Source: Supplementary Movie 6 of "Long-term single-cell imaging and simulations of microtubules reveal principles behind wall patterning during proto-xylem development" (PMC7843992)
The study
The authors use Arabidopsis seedlings in which dexamethasone activates the regulator VND7 and makes hypocotyl epidermal cells turn into proto-xylem. They combine live imaging and computer simulations to study how the cortical microtubule array is reorganised, including where and how microtubules are nucleated.

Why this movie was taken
It is the non-induced case, for comparison with induced cells. A hypocotyl cell of the VND7 line expresses mCHERRY-TUA5 (microtubules, magenta, left) and GCP3-GFP (a protein of the γ-tubulin nucleation complex, green, middle); the right panel is the merge. The same region is shown in all three. In the merge, the authors' white line marks the plus-end of one microtubule and an arrowhead marks a GCP3 focus; neither is necessarily drawn in every frame. Spinning-disc microscopy, one image every 5 s, 13 frames, clock 0 to 60 s. Scale bar 5 µm.

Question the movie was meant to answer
In a non-induced cell, where do GCP3 foci sit relative to microtubules, do they stay or move, and what do the microtubules near them do?

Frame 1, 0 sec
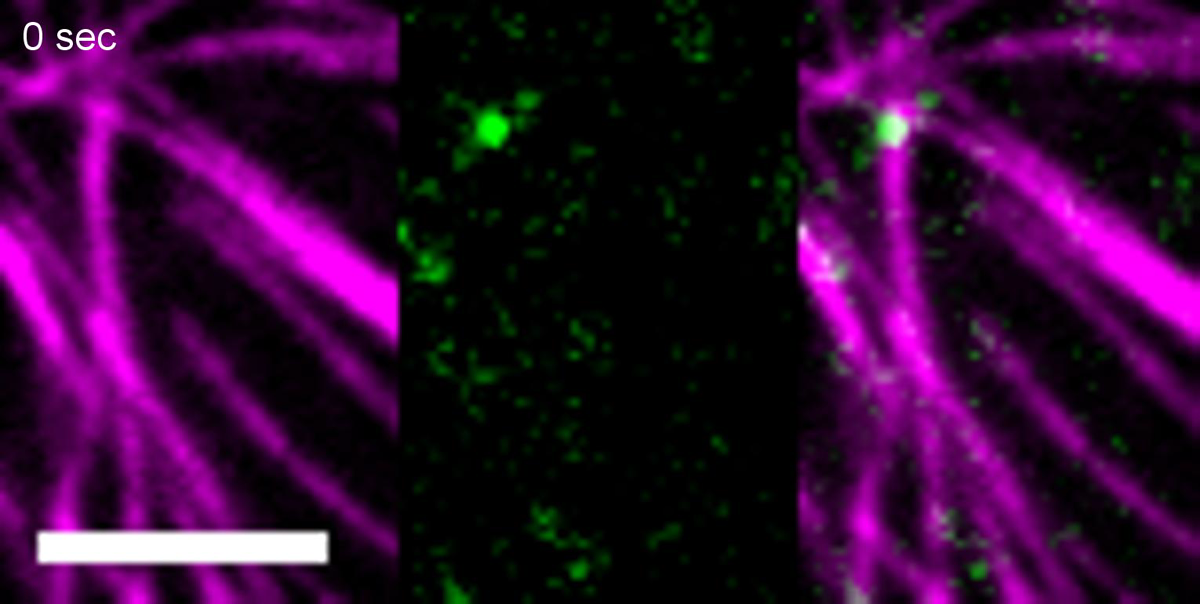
This hypocotyl epidermal cell keeps its microtubules in a flat array just under the plasma membrane, where they guide cellulose deposition. Plant cells lack centrosomes. From other work, γ-tubulin complexes containing GCP3 are recruited from the cytoplasm, mostly to the sides of existing microtubules, and template new ones that grow either at an angle of about 40° or parallel to the mother. The new minus end stays at the complex until katanin cuts it free, while the plus end grows and shrinks. VND7 is not induced here, so the array has not been told to form the bands of proto-xylem; the movie tests what nucleation complexes do in that baseline state.

At the start, TUA5 shows thick tracks, probably bundles, and thinner ones that may be single microtubules, several converging on one junction. The strongest GCP3 focus sits on the lattice just below that junction, at the head of a track running away from it, a position that fits a complex holding minus ends. Fainter GCP3 signal lies on a neighbouring bundle, but many weak specks are close to noise. One thin microtubule ends in open cortex between bundles; its polarity, and whether the bright complex is active, cannot be judged from one time point.

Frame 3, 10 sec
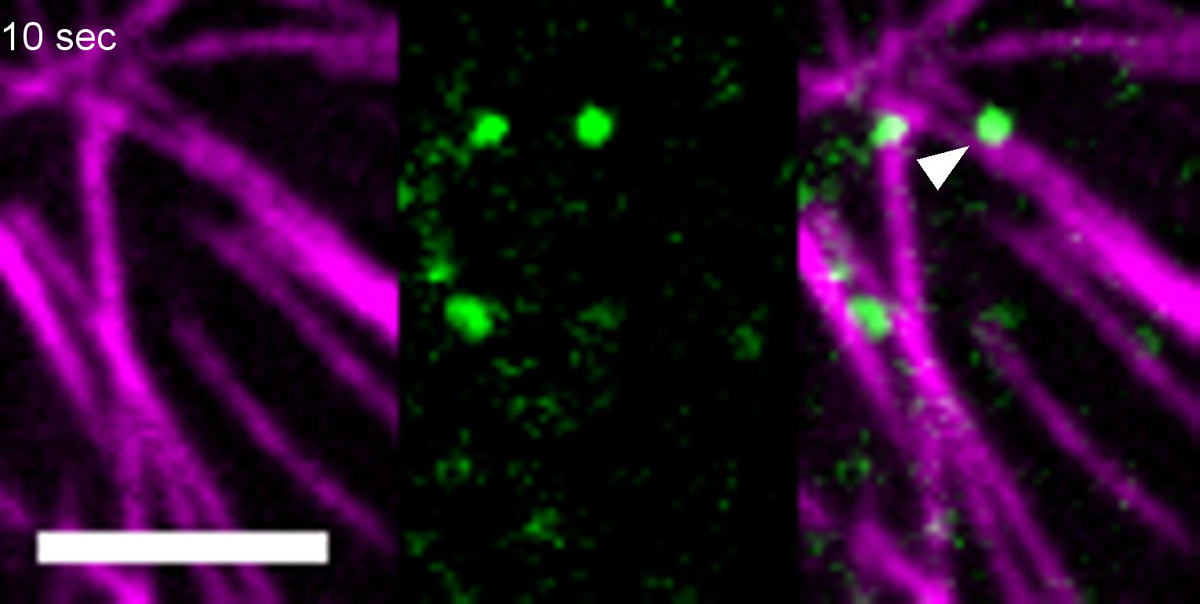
Two nucleation complexes have docked onto existing microtubules, most likely from the cytoplasm. One GCP3 focus, marked by the arrowhead, appears by 5 s on the edge of the thick bundle running away from the junction; another appears on or beside the neighbouring bundle across the central track. Neither is detectable at 0 s, and the marked one is clearly brighter by 10 s, perhaps as more complexes collect or the first settles. Both hold position, as does the original focus, which favours anchoring over transport along the lattice.

TUA5 shows no new branch at either site. In other work, nucleation follows docking after several seconds, and about three quarters of lattice-bound complexes leave without nucleating (PMC12425394), so docking alone does not prove activity. Parallel growth would also be hidden inside the bundle.

Meanwhile, the leftmost strand fanning out below the crossing loses most of its TUA5 along the part in view. It has probably depolymerised, though its polarity is unclear. What brightens where its lower part lay is a separate oblique strand that was already there at 0 s.

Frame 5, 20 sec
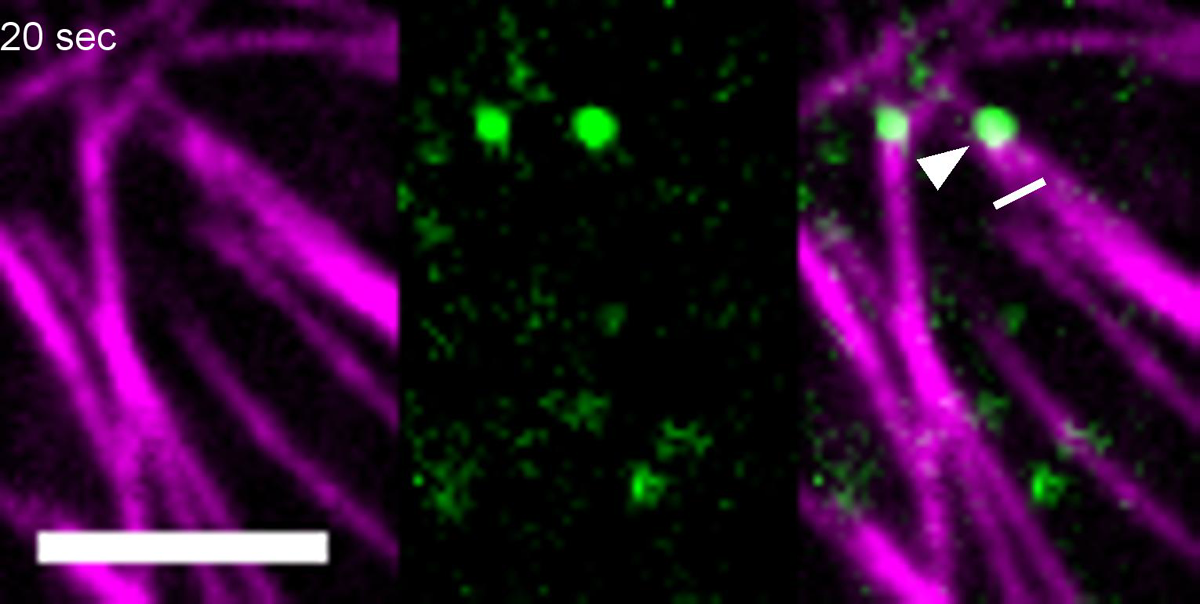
The marked complex has probably begun nucleating. From 15 s the authors' line places a plus-end just beyond the GCP3 focus, and by 20 s it lies roughly 1.2 µm away, having advanced about half a micrometre in 5 s. That is around 6–7 µm/min, within the range of plus-end growth in plant cortical arrays. TUA5 supports this only modestly, with signal broadening along the bundle's near side; the daughter seems to leave at a shallow angle and is hard to separate from its mother. The focus stays put and remains bright while the plus-end moves off, as expected if the complex caps an anchored minus end.

The complex on the neighbouring bundle is still there at 15 s but gone by 20 s, with no visible daughter. It probably dissociated without nucleating, though a short parallel microtubule could be hidden. The focus below the junction persists. Another focus, less than half as strong as the marked one, appears by 15 s in the open cortex between the central tracks and the thin microtubule, with no clear microtubule beneath it. A fainter one lies near the thin microtubule's free end.

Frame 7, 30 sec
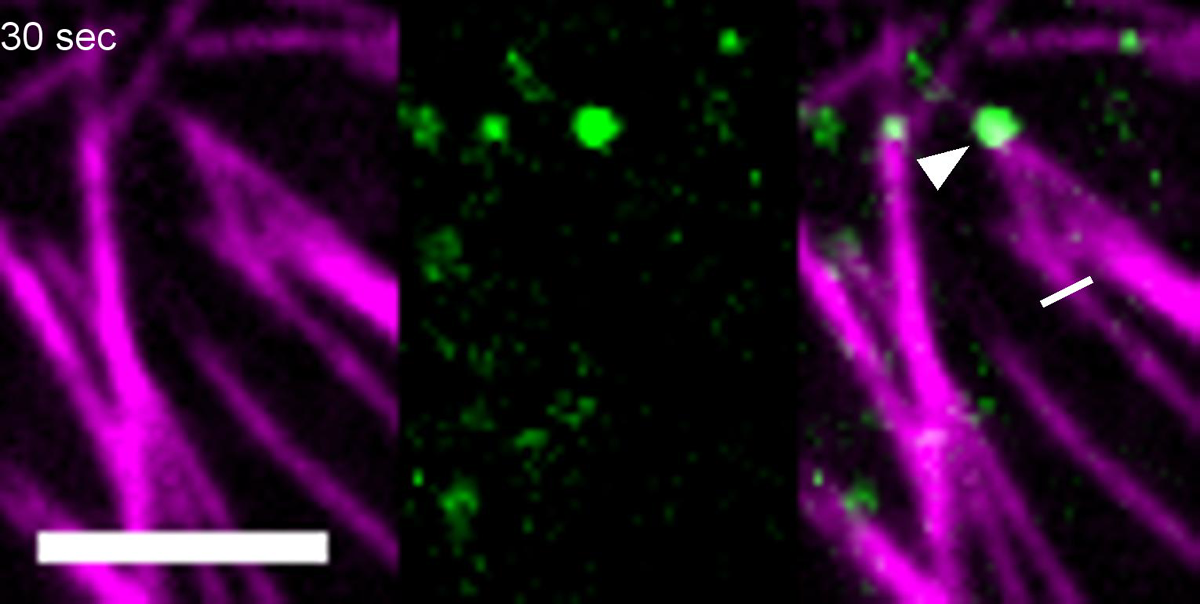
The marked complex has almost certainly nucleated, and its daughter is now growing fast. TUA5 shows a new branch leaving the bundle at the GCP3 focus, about 25–30° off the mother, so it was angled rather than parallel. The authors' plus-end mark moves from about 1.2 to 3.1 µm away in two nearly even steps, roughly 11 µm/min. That is brisk beside the 7.4 ± 1.4 µm/min measured in Arabidopsis cotyledons (PMC5443160), and faster than my 20 s estimate, which rested on one short step. The focus has not moved or dimmed, consistent with a complex still capping the minus end.

By 30 s the plus-end meets the thinner neighbouring microtubule at a shallow angle, which in other work favours zippering over crossing or catastrophe. The bundle's end near the junction thins meanwhile, probably as some of its microtubules shorten, which helps reveal the branch. Below the crossing, the fanned central strands gain TUA5 and close into one thicker bundle, by zippering or by growth.

Elsewhere, the focus below the junction stays in place but falls to about half its starting signal by 30 s, suggesting partial loss of complexes. The clear focus in open cortex is still present at 25 s and gone by 30 s, and the faint one near the thin microtubule's end is gone by 25 s; neither leaves a visible daughter. By 25 s new GCP3 settles on the transverse strand and beside the lower bundle.

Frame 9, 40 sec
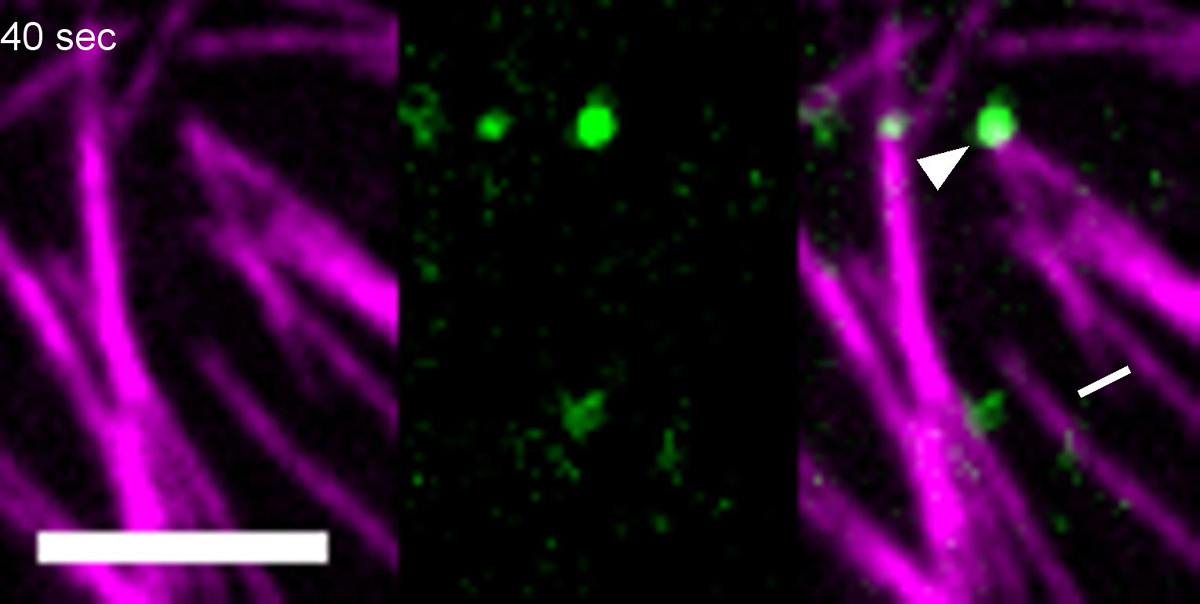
The daughter microtubule keeps elongating from its anchored complex and has crossed its neighbour. The authors' plus-end mark moves from about 3.1 to 4.8 µm from the GCP3 focus in two nearly equal steps, close to 10 µm/min, without pause or catastrophe. Its heading turns by less than 10°, away from the neighbour's axis, and it ends on the far side of the thinner microtubule, where faint TUA5 signal continues beyond their overlap. My suggestion that the shallow contact favoured zippering was therefore wrong for this encounter. The complex remains bright and in place, so growth has extended the plus-end without carrying the complex along.

The focus below the junction persists but stays dim, at about a third to 40% of its starting signal. The marked focus has not dimmed over the same time, so bleaching or defocus is an unlikely cause and part of the junction cluster has probably left. Other GCP3 is more transient: foci on the transverse strand and lower bundle disappear by 40 s, while a diffuse patch appears beside the central bundle, with no visible daughter yet.

The thin microtubule in open cortex continues to shorten at its near end, by about 0.8 µm since the start. That is near 1.3 µm/min, matching minus-end shrinkage in Arabidopsis (about 1.4 µm/min, against nearly 19 for plus ends; PMC5443160), so slow loss from a free minus end is likely.

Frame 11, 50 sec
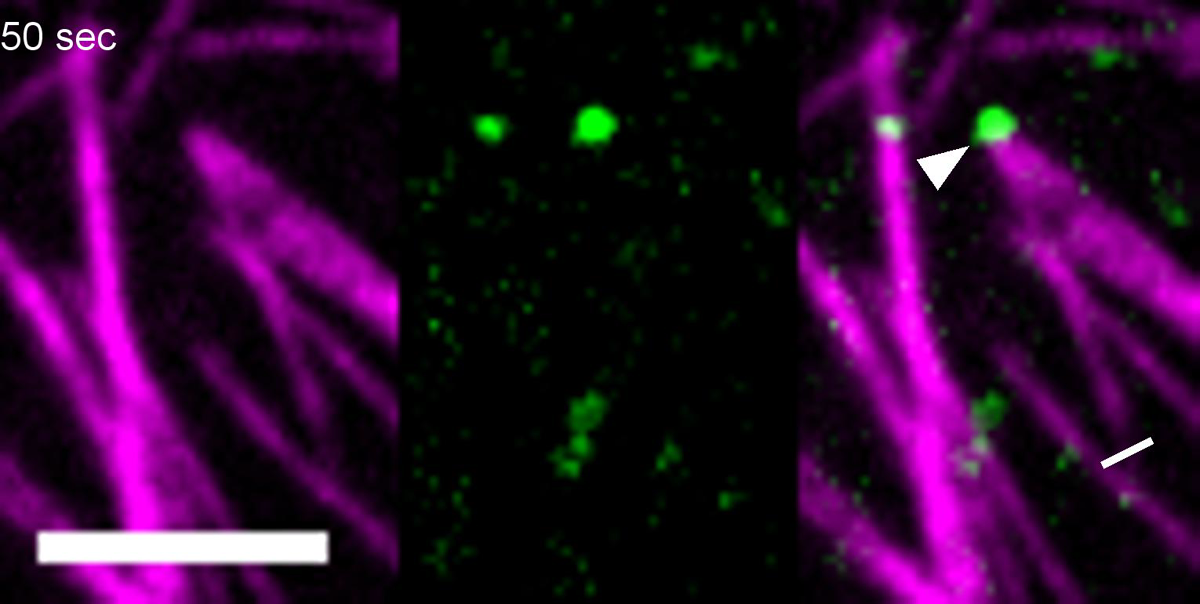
The daughter microtubule is still growing from its anchored complex, somewhat more slowly. The authors' plus-end mark advances from about 4.8 to 6.1 µm from the GCP3 focus in two even steps, near 8 µm/min, without a pause or catastrophe. TUA5 now shows the daughter as a separate strand beyond its neighbour, confirming that it crossed rather than zippered. By 50 s its tip nears the thin microtubule in open cortex, so another encounter is imminent. The GCP3 focus has kept its place but by 50 s has lost about a fifth of its signal, so some complexes may be leaving. Nothing yet shows that the minus end has been released.

The mother bundle loses TUA5 signal progressively farther from the focus, probably because a member is depolymerising, while the part beside the focus strengthens slightly, perhaps from new parallel growth hidden there.

The focus below the junction persists. The stretch of track joining it to the junction, which had thinned since the start, refills with TUA5 and is clearly stronger by 50 s. A microtubule has probably grown along it, though its direction cannot be read. The patch on the central bundle lasts and extends along it, still without a visible daughter. The thin microtubule's near end stops retreating, so its slow loss has paused.

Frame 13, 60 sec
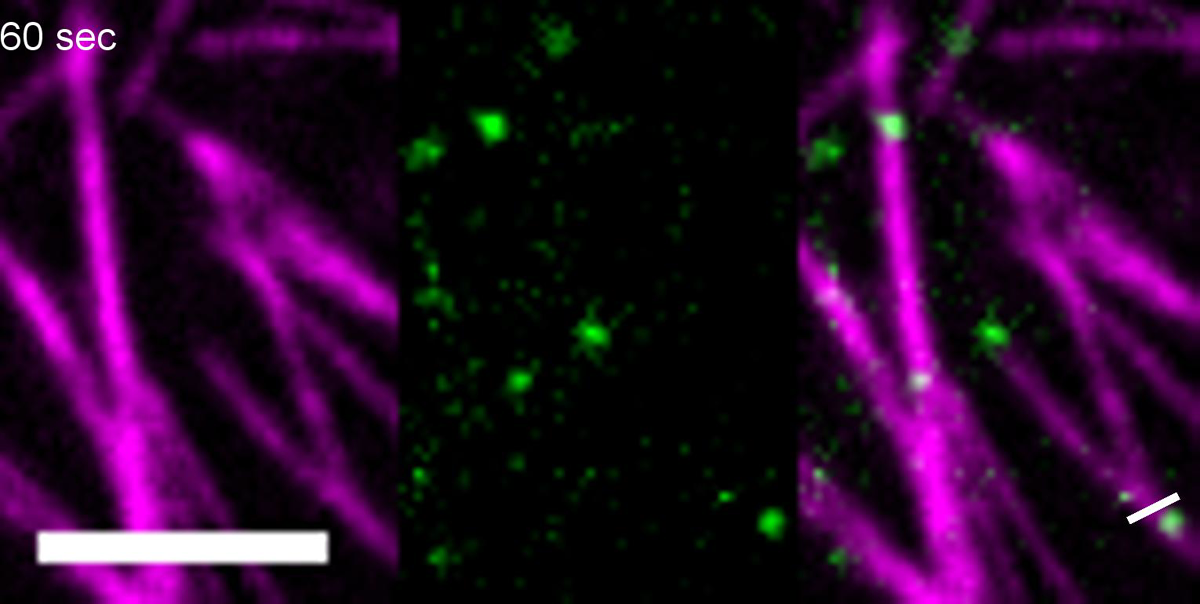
The anchored complex has left its site while its daughter survives. Its GCP3 signal continues to fall, to under 60% of its peak at 55 s, and disappears by 60 s without moving along the lattice, ending a stay of roughly 50 s that opened with docking and included nucleation. In other work, daughters are released by katanin about 64 ± 32 s after nucleation (PMC8211667), so a release here would be on time, but the daughter's base is too close to the mother to show whether it was cut. TUA5 shows no shortening, so any freed minus end is not yet visibly depolymerising. A faint strand now extends from the bundle's head toward the junction, perhaps regrowth of a bundle member.

The daughter's plus-end advances about 0.8 µm, then only 0.3 µm, as it reaches the thin microtubule in open cortex. Contact may be slowing it; zippering or crossing cannot be decided yet.

New complexes dock and hold from 55 s at that thin microtubule, one on it just ahead of the daughter's tip and another about 0.3 µm beyond its near end, where capping of a minus end is possible. The patch beside the central bundle disperses without a visible daughter, and a compact focus appears on that bundle at 60 s; the focus below the junction persists.

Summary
Hypocotyl epidermal cells have no centrosome, so they build their cortical array by recruiting γ-tubulin complexes to existing microtubules. In this non-induced cell, a GCP3 focus docked at the edge of a bundle by 5 s and brightened by 10 s. From 15 s a plus-end was marked just beyond it, and by 30 s TUA5 showed a daughter leaving the bundle at about 25–30°. The daughter grew at roughly 8–12 µm/min between 20 and 50 s, crossed one neighbour by 40 s, and slowed on reaching a second at 60 s. The complex stayed in place, began to dim at 50 s and disappeared by 60 s, while the daughter survived. Katanin severing may have accompanied this release, since the timing fits the 64 ± 32 s reported for wild type (PMC8211667), but the movie does not resolve it.

Other foci came and went without visible daughters, while the one below the junction stayed throughout, losing more than half its signal by 30–35 s. Around them the array remodelled: the mother bundle's junction-side end faded, some strands shortened and the central bundle thickened. No band pattern formed, although 60 s is too short to judge that.

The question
Partly answered. Most of the clearest GCP3 foci sit on microtubule lattices or at microtubule ends; one held from 15 to 25 s in open cortex. They stay in place until they vanish; I saw no convincing transport. The marked and junction foci remain within about 0.1 µm, whereas one focus in the induced cell of Supplementary Movie 7 shifts about 0.6 µm in 30 s. Stay times range from about 10 s to at least the whole minute. Frames at 20, 30 and 50 s show the marked complex fixed while its daughter's plus-end moves away, and 60 s shows the complex gone with the daughter still present.

Only one nucleation is clear, which fits other work where about three quarters of lattice-bound complexes leave without nucleating (PMC12425394). Daughters growing parallel inside bundles would be missed, weak foci approach noise, and one short region cannot give rates or a statistical comparison with induced cells.

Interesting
1. The focus below the junction persists for 60 s without a visible daughter, although TUA5 between it and the junction thins by 30 s and refills by 50 s. It may be a parked, inactive complex, or it may cap a microtubule hidden in the track; the refilling could be its daughter or an unrelated plus-end passing. Confidence in its persistence is high, in any explanation low. Longer imaging, with photobleaching of TUA5 beside it, would reveal hidden growth.

2. The mother bundle's junction-side end withdraws to about the GCP3 focus by 30–50 s, and a faint strand returns as the complex leaves. The complex might stabilise the lattice there, or hidden parallel daughters might start there; coincidence is possible. Confidence is moderate for the withdrawal, low for the cause. Many such sites could be compared with matched lattice lacking GCP3, with EB1 marking growing ends.

3. The thin microtubule in open cortex loses about 0.8 µm from its near end over 40 s, then stops, and GCP3 appears just beyond that end at 55–60 s. The pace, about 1.3 µm/min, matches minus-end shrinkage (PMC5443160), so the complex could be capping a minus end, or be about to nucleate. Confidence is moderate for the polarity, low for capping. EB1 or the minus-end marker SPIRAL2, with longer tracking, would test this.

